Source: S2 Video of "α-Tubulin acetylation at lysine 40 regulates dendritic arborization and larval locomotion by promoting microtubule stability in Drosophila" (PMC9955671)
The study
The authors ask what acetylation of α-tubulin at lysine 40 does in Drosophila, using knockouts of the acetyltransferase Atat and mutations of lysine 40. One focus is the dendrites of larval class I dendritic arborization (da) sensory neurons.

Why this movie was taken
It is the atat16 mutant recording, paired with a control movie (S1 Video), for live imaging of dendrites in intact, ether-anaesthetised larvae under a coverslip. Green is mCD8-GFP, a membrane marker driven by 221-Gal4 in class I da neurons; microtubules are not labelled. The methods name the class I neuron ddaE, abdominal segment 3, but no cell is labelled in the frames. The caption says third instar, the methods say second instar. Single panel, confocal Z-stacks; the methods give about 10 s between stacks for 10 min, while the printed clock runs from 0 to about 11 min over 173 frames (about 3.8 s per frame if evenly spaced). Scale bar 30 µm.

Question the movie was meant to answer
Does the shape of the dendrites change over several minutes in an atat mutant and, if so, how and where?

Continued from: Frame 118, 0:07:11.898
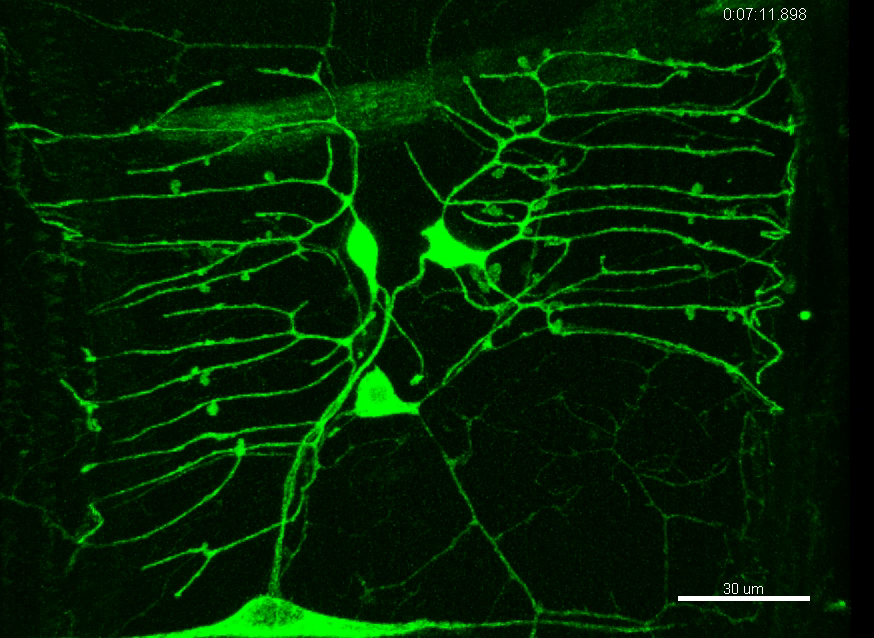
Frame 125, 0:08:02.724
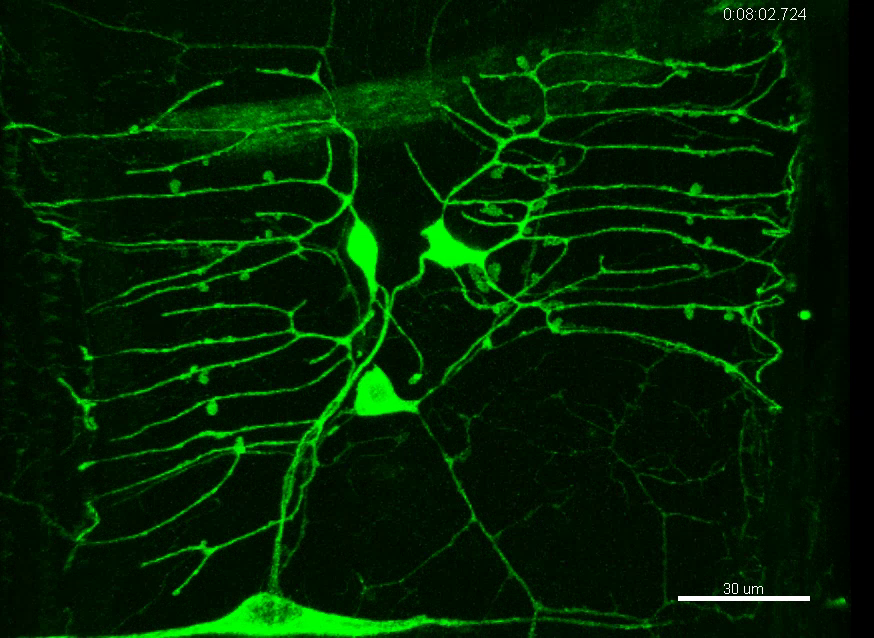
A new swelling forms on a right-hand dendrite: the faint bump on a smooth stretch of shaft becomes a rounded bud about 1.5 µm across within 50 s. That shaft had been unobstructed and bare for minutes, so this is local outgrowth of membrane and not an old protrusion turned into view. Older swellings grow as well; the ventral left-hand one reaches about 2.5 µm, as does the one near the soma end of a left-hand branch. Beneath the right-hand soma, the touching lobes form an elongated, mottled mass, which could reflect membrane folded inside the swelling.

The segment meanwhile resumes its slow relaxation after the lull. Over two more stacks, several left-hand tips creep outward by about 0.5–0.7 µm, and the dorsal right-hand margin moves out by about 1 µm, while the somata stay nearly in place. Neighbouring branches move as a group, which again points to body-wall movement. At eight minutes, branches lacking Atat show no clear retraction or loss, but they are still producing new swellings.

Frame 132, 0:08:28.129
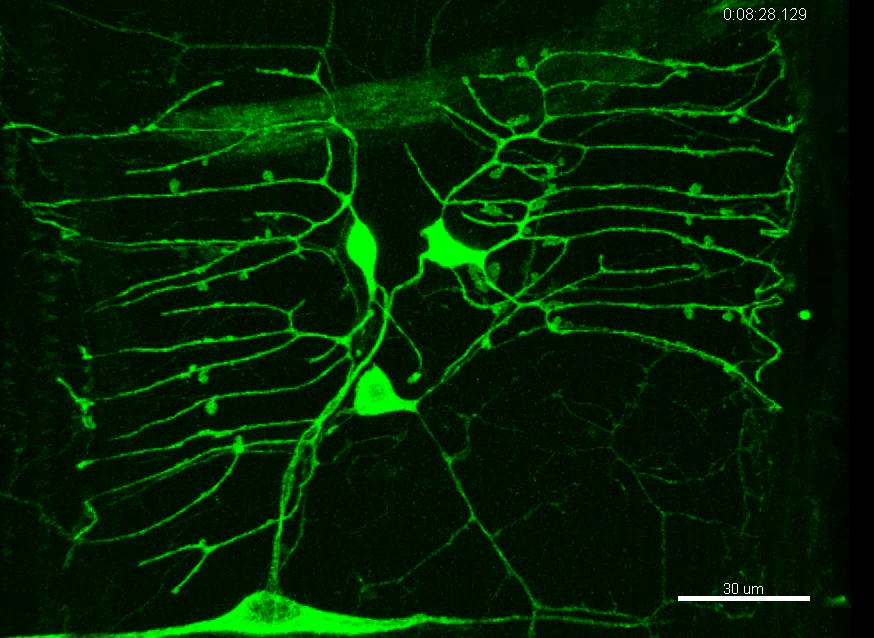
The newest swelling on the right-hand arbor continues to inflate while the body wall is in another near-lull. In this one new stack it widens from about 1.5 to 1.7 µm on the same spot of shaft. Most of the older swellings on both arbors keep their size or gain slightly, and a small bud on the ventral right-hand branch point stands out more clearly.

A few left-hand tips creep outward by about 0.3–0.4 µm, while the somata, the branch points and nearly all of the right-hand margin stay put. Several swellings, including those beneath the right-hand soma, look a little dimmer, and so do the shafts and fine processes. Bleaching or a small focus change explains the general loss; in the swellings, the membrane marker may also be spread over a larger surface. Their outlines do not shrink, so dimming is not loss. Without Atat, the shafts stay intact and the outgrowths show no sign of turning over.

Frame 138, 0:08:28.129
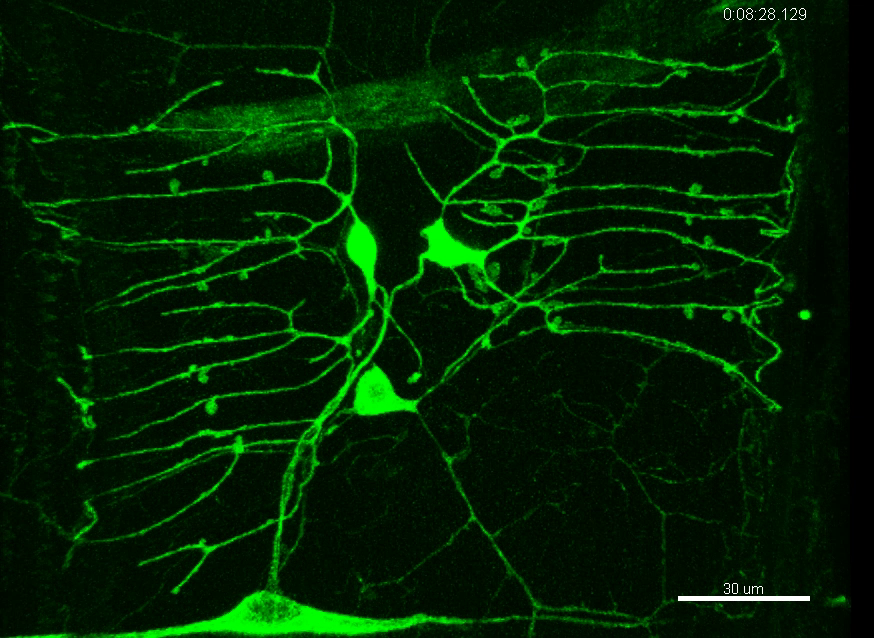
The neurons and the body wall show no change here: each soma, branch point, long terminal and rounded swelling keeps its place, including the side swellings along the left-hand comb branches and the young one on the right-hand arbor. The clock has not advanced from 8 min 28 s, so this is almost certainly the same stack held on screen. The stillness therefore adds no evidence that dendrites lacking Atat are stable, that the swellings have stopped growing, or that the segment has stopped relaxing. What it leaves in view is the state reached so far: rounded outgrowths on both arbors, borne on continuous shafts. The young swelling is the useful one to follow, because its starting point was bare shaft and any further gain in size can be judged against the shaft beside it.

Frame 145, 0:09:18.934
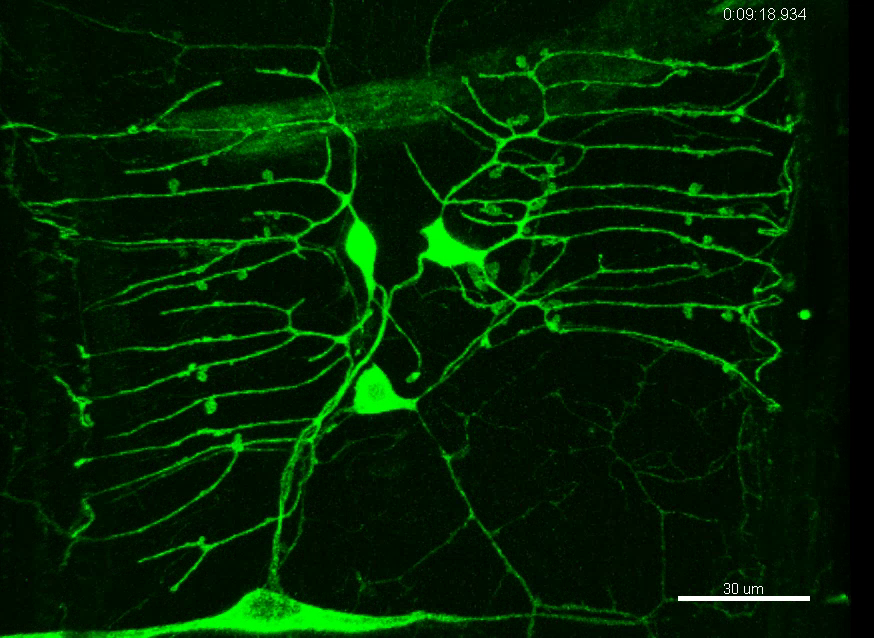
The swellings persist and the youngest keeps growing while the body wall resumes its slow creep. Over two new stacks, the newest right-hand swelling widens from about 1.7 to 1.9 µm, and the one near the soma end of a left-hand branch by about 0.1 µm; most others keep their size. Several larger ones become dimmer and more mottled without shrinking. Bleaching contributes, since the shafts dim too, but a fixed amount of labelled membrane spread over a larger surface would add to the effect.

The outermost dorsal tip and several ventral tips of the left-hand arbor move outward by about half a micrometre, while the triangular soma, the right-hand soma and most of the right-hand margin hardly move. The elongated soma at the ventral end of the axon bundle, probably a bipolar (dbd) neuron, shifts slightly the same way and dorsally, so the tissue is carrying several cells together. After nine minutes without Atat, no branch has clearly retracted.

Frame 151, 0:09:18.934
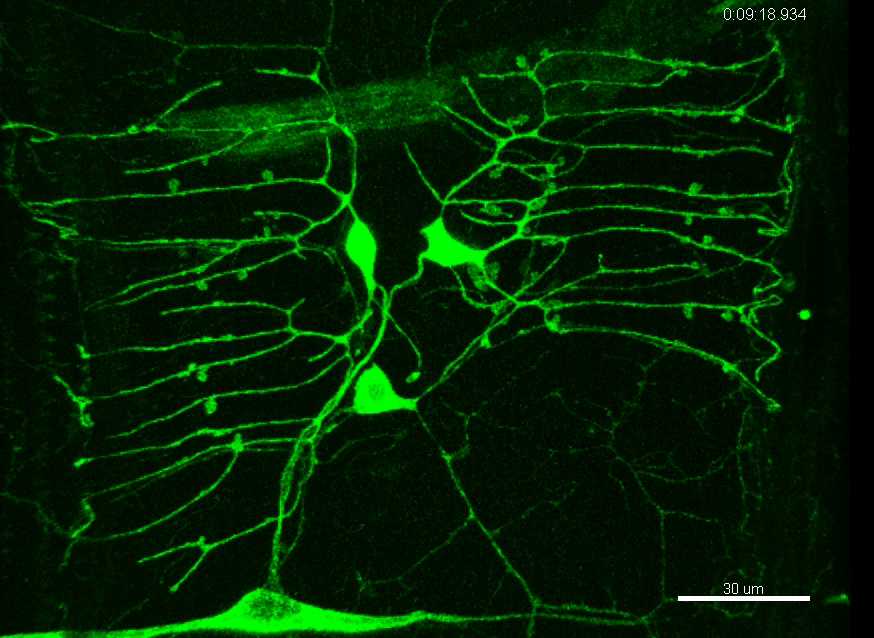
The neurons and the body wall show no change here: each soma, branch point, tip and rounded side swelling along the comb branches keeps its outline and place. The clock still reads 9 min 18 s, so this is almost certainly the same stack held on screen, and the stillness is not evidence that the segment has stopped creeping or that the swellings have stopped growing.

The hold also marks a limit on what the movie can show. New stacks arrive only about every 25 s, so a thin actin-driven process that extended and withdrew between two of them would be missed. What the earlier stacks support is slower: the long shafts persist, swellings have formed at sites that were bare, and those already present have grown over minutes and not collapsed. What fills them, and what pushes the membrane outward, cannot be read from a membrane marker alone.

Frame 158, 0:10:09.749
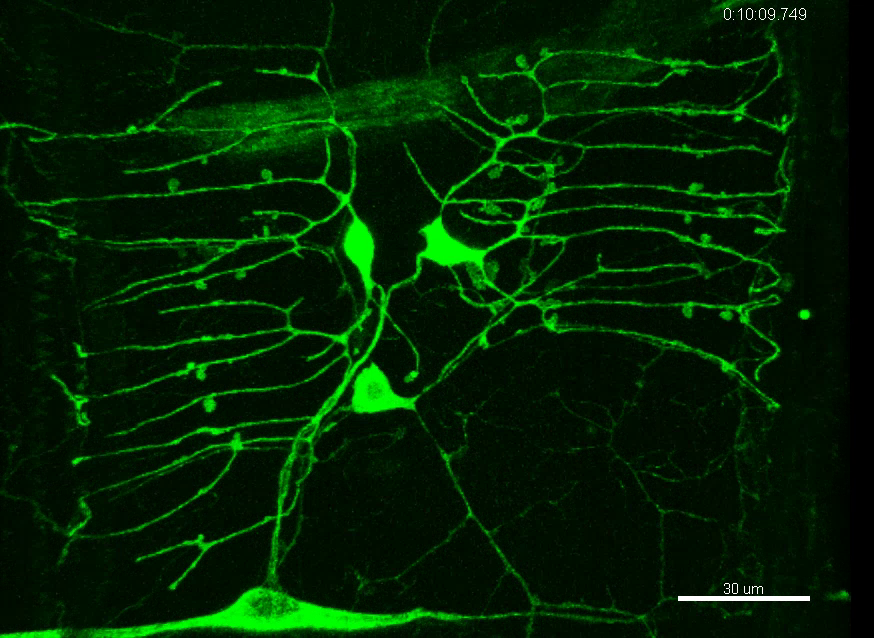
The swellings on both arbors enlarge further as the body wall shifts slightly. Over two new stacks, the youngest right-hand one grows from about 1.9 to 2.2 µm, the one near the soma end of a left-hand branch from 2.6 to 2.8 µm, and another on a right-hand branch grows and leans over into two lobes. Their shafts remain narrow and continuous, so the added outline belongs to the swellings and not to a general blur or widening of the dendrites.

The left-hand side meanwhile keeps creeping outward: several ventral tips move by about 0.6–0.7 µm. The middle of the right-hand arbor's margin moves inward by about 0.6 µm, and its soma shifts the same way by about 0.3 µm. Neighbouring right-hand tips move together, so a small drift of the segment or partial refolding of the border is more likely than several dendrites retracting at once. At ten minutes, remodelling without Atat is still concentrated in these rounded outgrowths, and the forked branch keeps its length.

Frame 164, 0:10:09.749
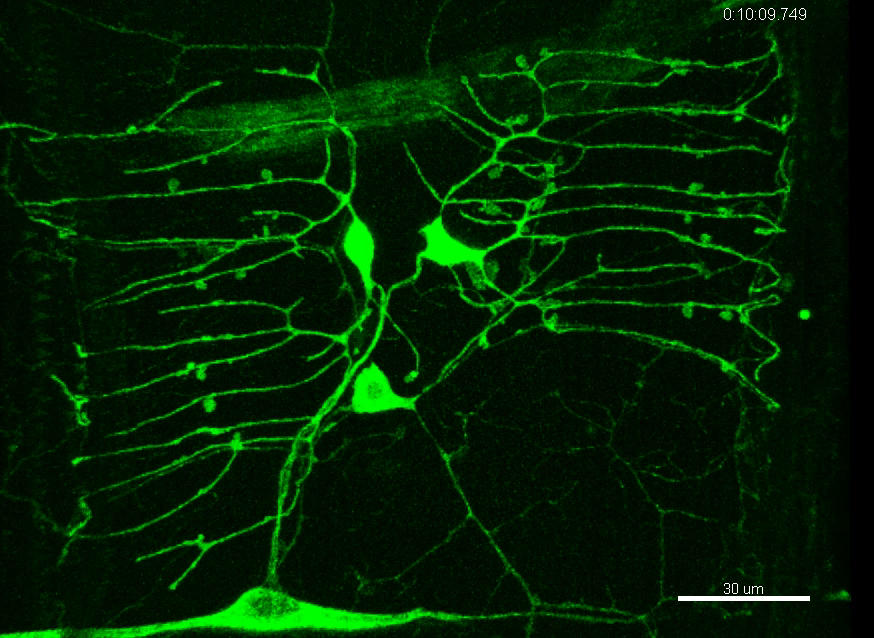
The neurons and the body wall show no change here: each soma, branch point, tip and rounded side swelling, including the stalked ones on the left-hand comb branches, keeps its outline and place. The clock still reads 10 min 9 s, so this is almost certainly the same stack held on screen. It adds no evidence that dendrites lacking Atat are stable or that growth of the swellings has ended, and it cannot show whether the right-hand border is refolding or only slipped back briefly. If the right-hand margin shifts again in a later stack while the inner branches keep their lengths, that would favour tissue movement; shortening of single tips from their own branch points would favour retraction.

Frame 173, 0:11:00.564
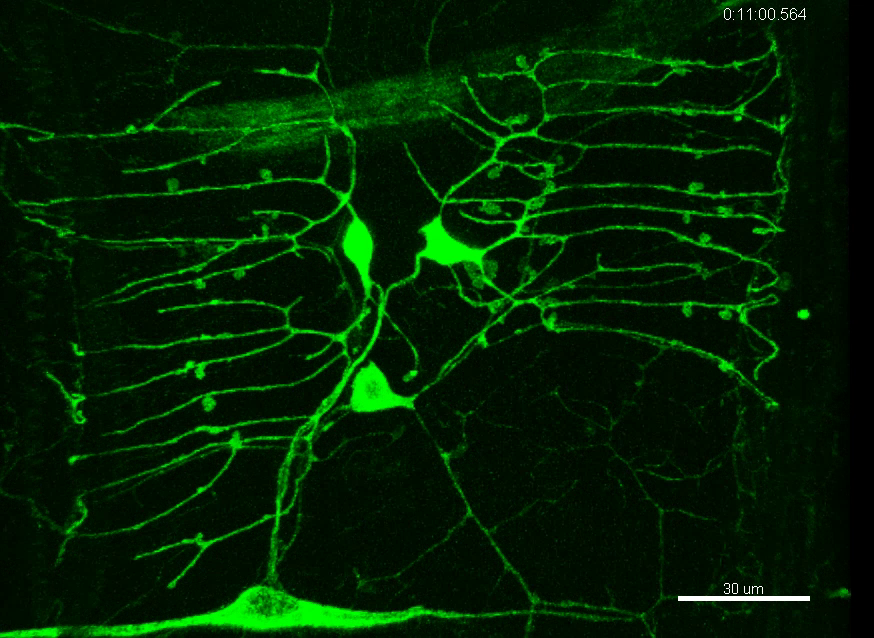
The swellings are still growing when the recording ends. Over two more stacks, the older one on the left-hand branch widens from about 2.5 to 2.9 µm while becoming pale and mottled, the ventral left-hand one reaches a similar size, and the two-lobed one on a right-hand branch enlarges to about 3 µm. Those beneath the right-hand soma form broad, mottled lobes. Paler interiors in larger outlines fit membrane spread around an expanding interior, with bleaching adding to the loss of brightness. None has collapsed or become a twig.

The left-hand border also keeps opening: several ventral tips move outward by about 0.7–0.9 µm, whereas the swellings midway along those branches and their soma move only about 0.2 µm. The right-hand tips slip inward by about 0.3 µm together with their soma and a bright spot beyond the arbor, which favours drift or partial refolding over retraction. At eleven minutes without Atat, the shafts remain intact and the dendrites' own change is local swelling. Whether it reflects losing Atat, or mounting and imaging stress, depends on the control.

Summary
Class I da neurons, proprioceptors thought to sense body-wall folding through bending of their branches (PMC7837678), spread comb-like arbors supported by microtubules. In this atat mutant their dendrites swelled locally. Rounded membrane protrusions grew from the sides of intact shafts, beginning in the first minute and continuing to 11:00. Some enlarged from nubs present at the start; others arose on bare shaft, by 0:51 and 1:16 and, most clearly, on a right-hand branch after 7:12. Typical ones reached about 2–3 µm across, and short twigs swelled into lumpy lobes. They became paler and mottled as they grew, and none that was followed collapsed or became a twig. No shaft broke, and no long branch clearly grew or retracted.

The body wall also moved. It lengthened fastest between 2:07 and 2:58, carrying tips on both sides outward. The right-hand margin had largely settled by 4:39 and later slipped back slightly; the left kept opening. The dorsal left-hand tip moved at least 13 µm farther from its soma, roughly 20%, whereas sites midway along branches moved only about 5%. Neighbouring tips moved together, so unfolding near the segment border explains this better than growth.

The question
Yes: dendrite shape changes in the atat mutant, mainly by progressive swelling at more than fifteen scattered sites along the comb-cell shafts and short twigs. One left-hand site grew from bare shaft to about 2.9 µm in ten minutes; compare 0:00, 3:23, 6:47 and 11:00. Focus or tilt cannot easily explain it, because many sites enlarge while the neighbouring shafts do not widen. Outward movement of the arbor margins is a second, mostly passive change. In the control movie, about as long, dendrites stay smooth and no comparable swellings appear. This supports a link to losing Atat, but it is one larva each, and the control body wall moved only about 1–2 µm. More animals are needed. Stacks arrive about every 25 s, so brief events could be missed.

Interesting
1. The ring-like, then mottled outlines could be membrane around fluid, or hold internal membrane stores. I am confident that they enlarge and unsure what fills them. Cytosolic and membrane markers imaged together, with microtubule and actin reporters, would distinguish these.

2. Loss of microtubule acetylation might make shafts less able to withstand mechanical stress; acetylation is reported to protect microtubules from it (PMC9385713). Swelling here began before the fast stretch and continued when the tissue was nearly still, so ongoing stretch is not required, though strain could add to it. The link to microtubule damage is a guess. Controlled stretch of control and mutant larvae, with varied anaesthesia and laser dose, would test it.

3. Similar swellings are not evident on the long dendrites of the triangular, probable class IV, cell. Comb cells might be more susceptible, but weak labelling makes this tentative. Class-specific drivers at matched brightness, and Atat rescue in one class, would test it.

